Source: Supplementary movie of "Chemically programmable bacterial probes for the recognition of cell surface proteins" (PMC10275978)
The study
The authors coat E. coli carrying a His-tagged outer membrane protein (OmpC) with DNA duplexes that bear fluorescent dyes and a small-molecule ligand for a cancer cell surface protein, and test these "B-probes" on cultured human cancer cells and tumour sections.

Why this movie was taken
To image the bacterial probes together with living cells over time. LNCaP prostate cancer cells were transfected with mCherry-CaaX-HRas, which marks the plasma membrane (pink). The bacteria (cyan) are B-probe 4, whose DNA carries six FAM dyes and glutamate urea, a ligand for PSMA. The file's caption is uninformative; the text points to this probe rather than the control without ligand. The images are 3D surfaces computed from deconvolved z-stacks (0.31 µm steps), not raw fluorescence; in some views the membrane surface is made transparent. Live imaging was at 37 °C and 5% CO2. The printed clock runs from 0 to 29 min, with about 7 distinct images. Scale bar 2 µm.

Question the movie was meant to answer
Where are the bacteria relative to the cell membrane, and does this change over time?

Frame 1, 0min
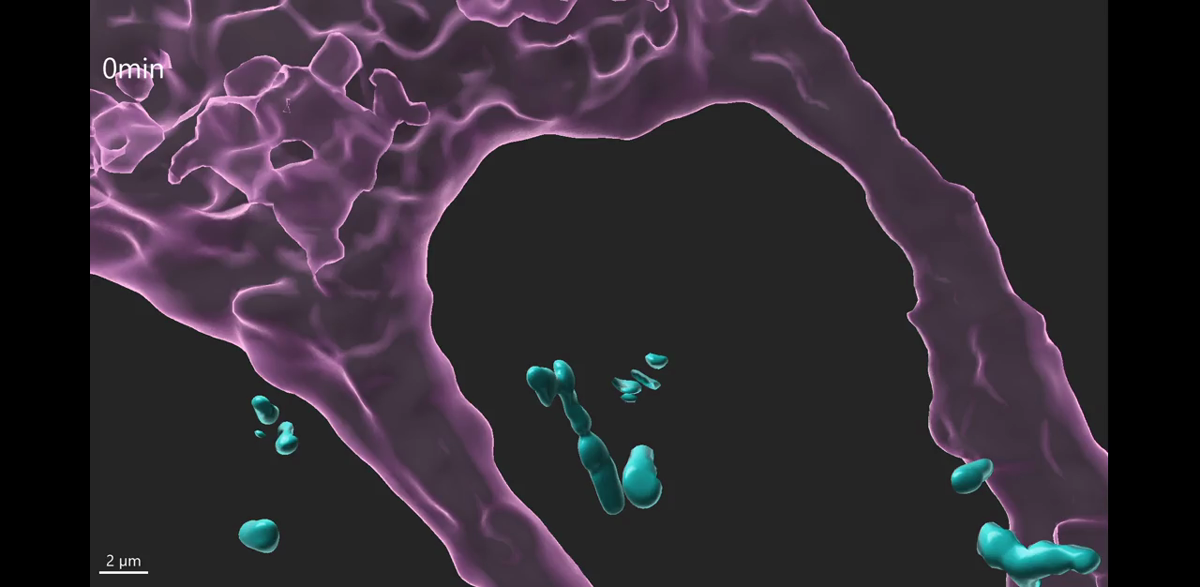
LNCaP prostate cancer cells display PSMA, a membrane glycoprotein whose enzyme site faces outward, and glutamate urea ligands fit into that site. Each E. coli here carries many such ligands on DNA duplexes held by His-tagged OmpC, so a bacterium touching the cell could form many weak bonds at once and stay put. The movie probes whether these bacteria hold to the membrane, move along it or enter the cell. PSMA itself is known to be internalised through clathrin-coated pits, but a micrometre-scale rod is much larger than a typical pit.

At 0 min the LNCaP membrane, marked by CaaX-anchored mCherry, forms a ruffled, folded cell body that extends two long processes around a cell-free space. Bacteria already lie at one process: a short rod meets its edge, and a bent chain or cluster lies across it farther along. Ligand–PSMA binding would explain this, though one projected view cannot separate contact from overlap in depth, or binding from chance settling. Other bacteria, including an end-to-end chain probably made of dividing or adhering cells, sit away from any visible membrane, perhaps settled on the substrate. The small fragments are probably bacteria with patchy FAM signal, incompletely captured by the surface rendering.

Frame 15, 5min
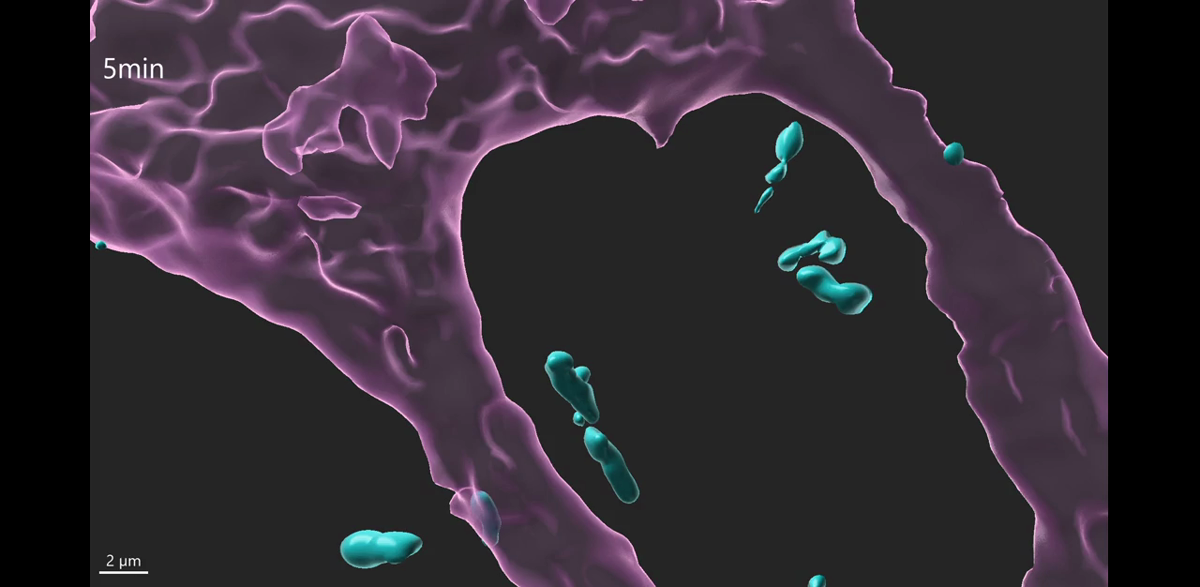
The LNCaP cell is shifting sideways past the bacteria, and the bacteria on it are exchanging places rather than all holding firm. Both processes have moved the same way, the near one about 2 µm into the cell-free space, while the end-to-end chain, probably the same one settled on the substrate, moved only about 0.5 µm. The rod and bent cluster on the far process at 0 min did not follow it and are gone, so those contacts were short-lived or only overlap in projection, which weakens my earlier reading of ligand–PSMA binding there. Other bacteria now lie in the cell-free space, and a small one touches the far process's outer edge. They may have drifted or swum in, since five-minute gaps do not let us follow individuals.

A bacterium at the near process now looks dimmed by overlying membrane, beside a small membrane flap absent before. The cell may be folding membrane around a bound bacterium, probably by actin-driven ruffling, but the rod could equally lie beneath the process. The cell's folds have changed shape, and a pointed protrusion has appeared between the processes, away from any visible bacterium.

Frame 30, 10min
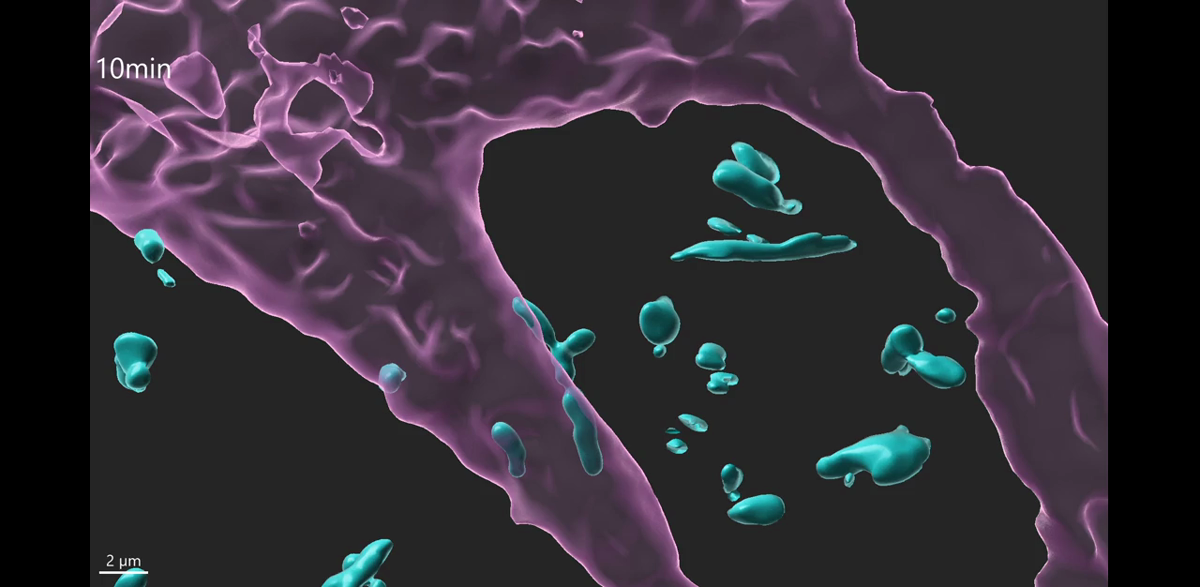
The LNCaP cell is gaining bacterial contacts along the near process, the one that held the dimmed rod. That process has swung or spread another 2–3 µm into the cell-free space, while the far process stayed nearly in place. The end-to-end chain, probably the same one, now meets its inner margin: one rod lies within the process outline and a branched group straddles the edge. The process made this encounter, because the chain hardly moved sideways. It did move about 2–3 µm along the process toward the cell body, after shifting little before, so something may already be drawing it inward: coupling to the cell, plausibly through ligand–PSMA bonds, or drift of a loose chain.

The earlier rod, if the same one, has moved about 3 µm, both sideways with the process and cellward, as a coupled bacterium would. It now sits farther from the margin and its flap is gone, which fits membrane closing around it but does not prove it. Membrane veils several bacterial segments, so these lie inside or beneath the process, and sliding over bacteria explains this as well as uptake. Other bacteria touch the cell's outer margin at two places. More occupy the space, probably newly settled, and the pointed protrusion has shrunk to a bump.

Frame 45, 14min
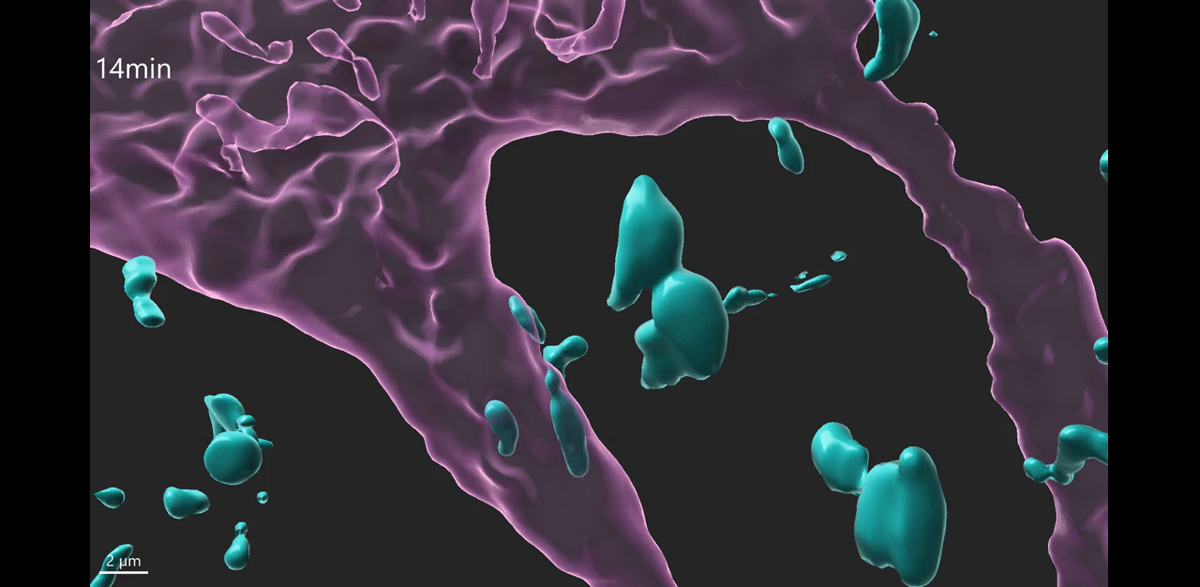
The bacteria associated with the near process are staying put while those in the cell-free space rearrange. The upper segment, the branched group straddling the edge and the two rods within the outline keep nearly the same arrangement as at 10 min. The lower rods have shifted by under 1 µm, roughly with the process as it swings slightly back. This strengthens the case for attachment, with many glutamate urea–PSMA bonds a plausible anchor, but rods trapped beneath the process would also persist. Membrane still veils them, with no clear progress toward uptake. Contacts on the outer margin differ: the small bacterium on the process is gone, whereas one farther back on the cell body, if it is the same one, has stayed at the margin as that margin advanced by about 1 µm.

Away from the membrane, large lumps have replaced the scattered bacteria. Growth cannot explain this in four minutes; bacteria probably drifted in and clumped, although movement during z-stack acquisition could fuse or swell their surfaces. Another bent chain now crosses the far process, a new contact or merely overlap in depth.

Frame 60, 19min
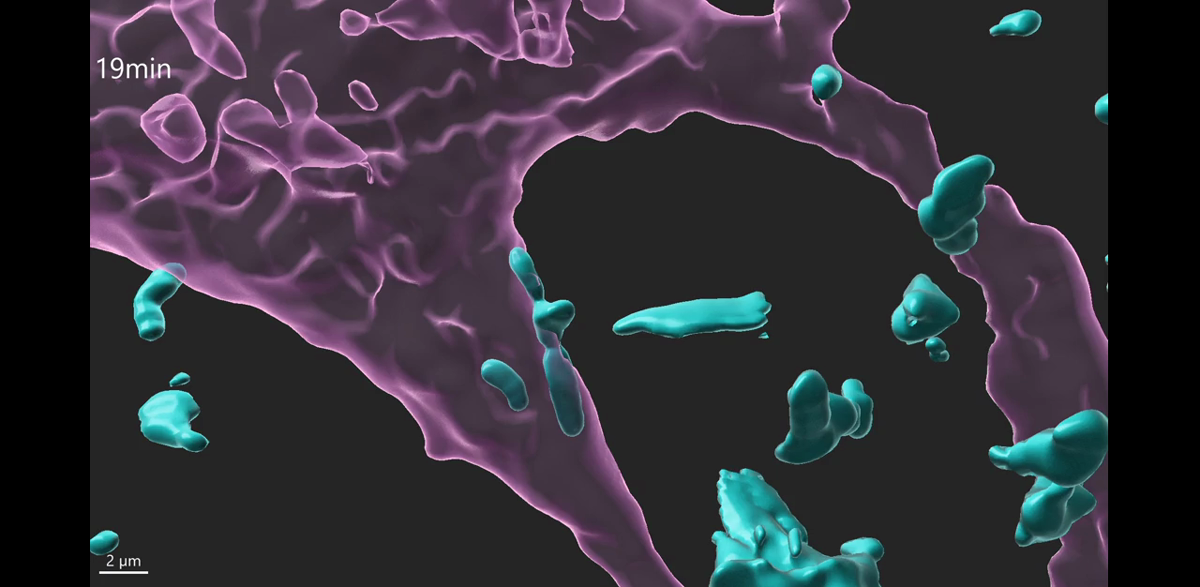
The LNCaP cell is now carrying the bacteria on its near process along with it. The upper segment, branched group and both inner rods have moved together by 1.5–2 µm toward the cell body, keeping their order while the outer margin beside them stayed almost still. Farther out the process has started to thin, from about 5 to 3.5 µm, as its outer margin draws in. This weakens the idea that the bacteria simply rest on the substrate beneath a sliding cell. They are more likely coupled to its surface, plausibly through glutamate urea–PSMA bonds, and drawn inward by rearward flow of membrane and cortical actin; being dragged beneath the process remains possible. The isolated rod has also turned, so its hold is not rigid. Membrane veils the lower rods but less of the upper segment, so uptake is not shown.

The bacterium on the cell body's outer margin, probably the one there at 14 min, now has one tip veiled. Clusters overlap the far process at new sites, perhaps fresh contacts, and near its base a bacterium lies over the process beside a small new gap in the membrane. In the cell-free space, aggregates have again changed shape and place, so they remain mobile, though motion may distort their surfaces.

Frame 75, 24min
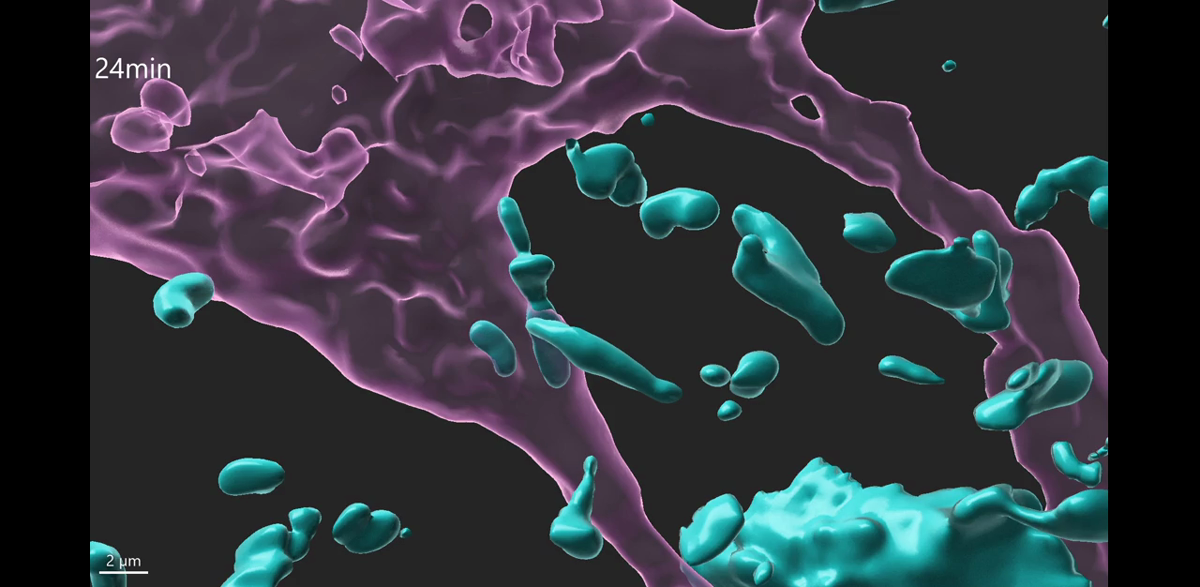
The anchored group is still riding with the LNCaP cell while many other bacteria come and go. The upper segment, branched group and both inner rods have moved another 1.5–2 µm toward the cell body in the same order. This time the outer margin just beyond them has drawn in by a similar distance, and the shaft farther out has thinned to about 2–3 µm, so the process is probably retracting toward its base and carrying them. That supports coupling to the cell, plausibly through glutamate urea–PSMA bonds, but does not separate surface binding from entrapment beneath. The lower rods stay veiled while the upper bacteria lie uncovered along the edge, so uptake is still not shown.

The bacterium at the cell's outer margin, probably the same one, has turned and lost its veiled tip, arguing against progressive engulfment there. A long rod or chain newly overlaps the anchored group, and a cluster meets the process farther out. Far-process clusters have changed again. The bacterium near that process's base has gone, and the gap beside it is now a clear, larger hole, suggesting local thinning, though very thin membrane could escape the surface rendering. The large aggregate near the near process's distal end has grown, probably by clumping.

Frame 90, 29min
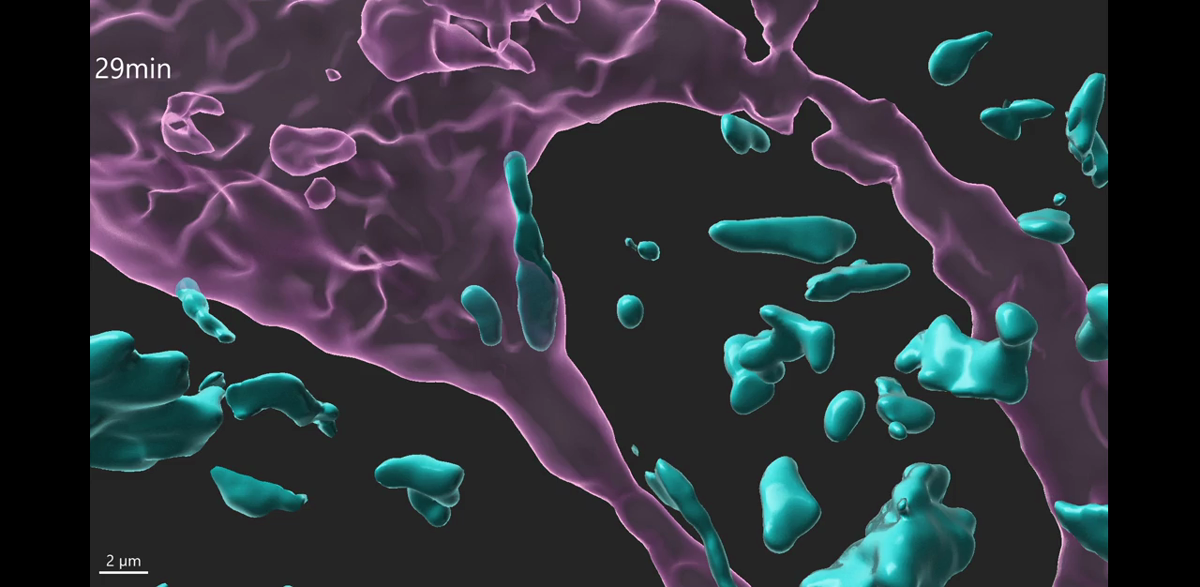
The anchored bacteria are still travelling with the LNCaP cell: the upper chain, lower rod and isolated rod have moved another 1.5–2 µm toward the cell body, keeping their order, while the chain has straightened and its upper part now lies over the process's broad base. The near process's outer margin has drawn in again beside them, although its thin distal shaft, now about 2 µm wide, has swung into the cell-free space, so actomyosin is probably remodelling the process rather than simply retracting it. Many glutamate urea–PSMA bonds remain a plausible anchor. The lower rods are still veiled, so surface binding, entrapment beneath and uptake remain unresolved.

Most other contacts are briefer. The long rod overlapping the group at 24 min has gone, and another now lies along the distal shaft. The large aggregate has shrunk or moved partly out of view. The bacterium at the outer margin is the likely exception: if it is the same one, it has kept to the margin for several frames and again has a veiled tip, whose coming and going suggests shifting overlap rather than steady engulfment.

The far process has narrowed to a neck about 1 µm wide where its hole has opened into a cleft. Since the hole was widening before, progressive local thinning is likely, though very thin membrane could escape the surface rendering.

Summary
B-probe 4 bacteria carry many glutamate urea ligands, which should let each one form several weak bonds with PSMA on the LNCaP surface. At 0 min most bacteria lay off the membrane, and those at the far process were gone by 5 min. From 0 to 10 min the near process advanced about 4 µm into the cell-free space and met a bacterial chain, which from 5 to 10 min also moved 2–3 µm toward the cell body. That chain and a nearby single rod then stayed with the cell. From 14 to 29 min the lower rod and single rod moved about 5 µm toward the cell body, keeping their order, while the shaft beyond them thinned from about 5 to 2 µm. Coupling to membrane and cortical actin flow, plausibly through PSMA, would explain this; entrapment beneath the process could too. One further bacterium probably stayed at the cell body's outer margin from 10 to 29 min. Others came and went, and clumps formed and changed throughout. The area covered by bacteria rose eight- to ninefold from 5 to 24 min, faster than growth allows, so bacteria probably drifted in and settled; the tracked single rod also looked about a third wider by 24 min, so swelling of the computed surfaces adds to the rise. The cell kept remodelling its folds and processes.

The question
The movie answers this partly. Bacteria lie free of the membrane, at its edges, and within the outline of a process, and these positions do change. The chain goes from separate at 0 and 5 min to straddling the near process at 10 and 14 min, then travels cellward with it through 29 min. Far-process contacts change between frames. Uptake is not shown: the lower rods look veiled from 10 min onward, but the upper segment, partly veiled at 10 and 14 min, is uncovered at 24 and 29 min. Without side views or a ligand-free control, surface binding, entrapment beneath and internalisation cannot be separated, nor can PSMA dependence be shown.

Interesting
First, the two inner rods move cellward at roughly 0.3 µm/min from 14 to 29 min, and their gap narrows from about 2.9 to 2.3 µm, while the shaft beyond them thins. This could report converging cortical flow or a process withdrawing into its base. I am fairly sure of the motion, less of its cause. Actin imaging with myosin II inhibition, plus ligand-free bacteria and inert beads, would test it.

Second, one group on the near process, and probably one bacterium on the outer margin, persist for about 20 min while most other contacts are brief. Local PSMA density, the number of ligands engaged or trapping under the process could decide this. My confidence is moderate, because individuals cannot be followed with certainty. Faster imaging with labelled PSMA, free competing ligand and PSMA-knockout cells would help.

Third, a small gap appears in the far process at 19 min beside a bacterium lying over it, is a larger hole at 24 min with that bacterium gone, and becomes a cleft beside a narrow neck at 29 min. The process may be thinning under tension, and the bacterium's presence may be chance. I am fairly confident that the gap widens, but have low confidence in its cause, since thin membrane may escape the rendering. Raw z-stacks, a cytoplasmic dye and bacteria-free cells would check this.

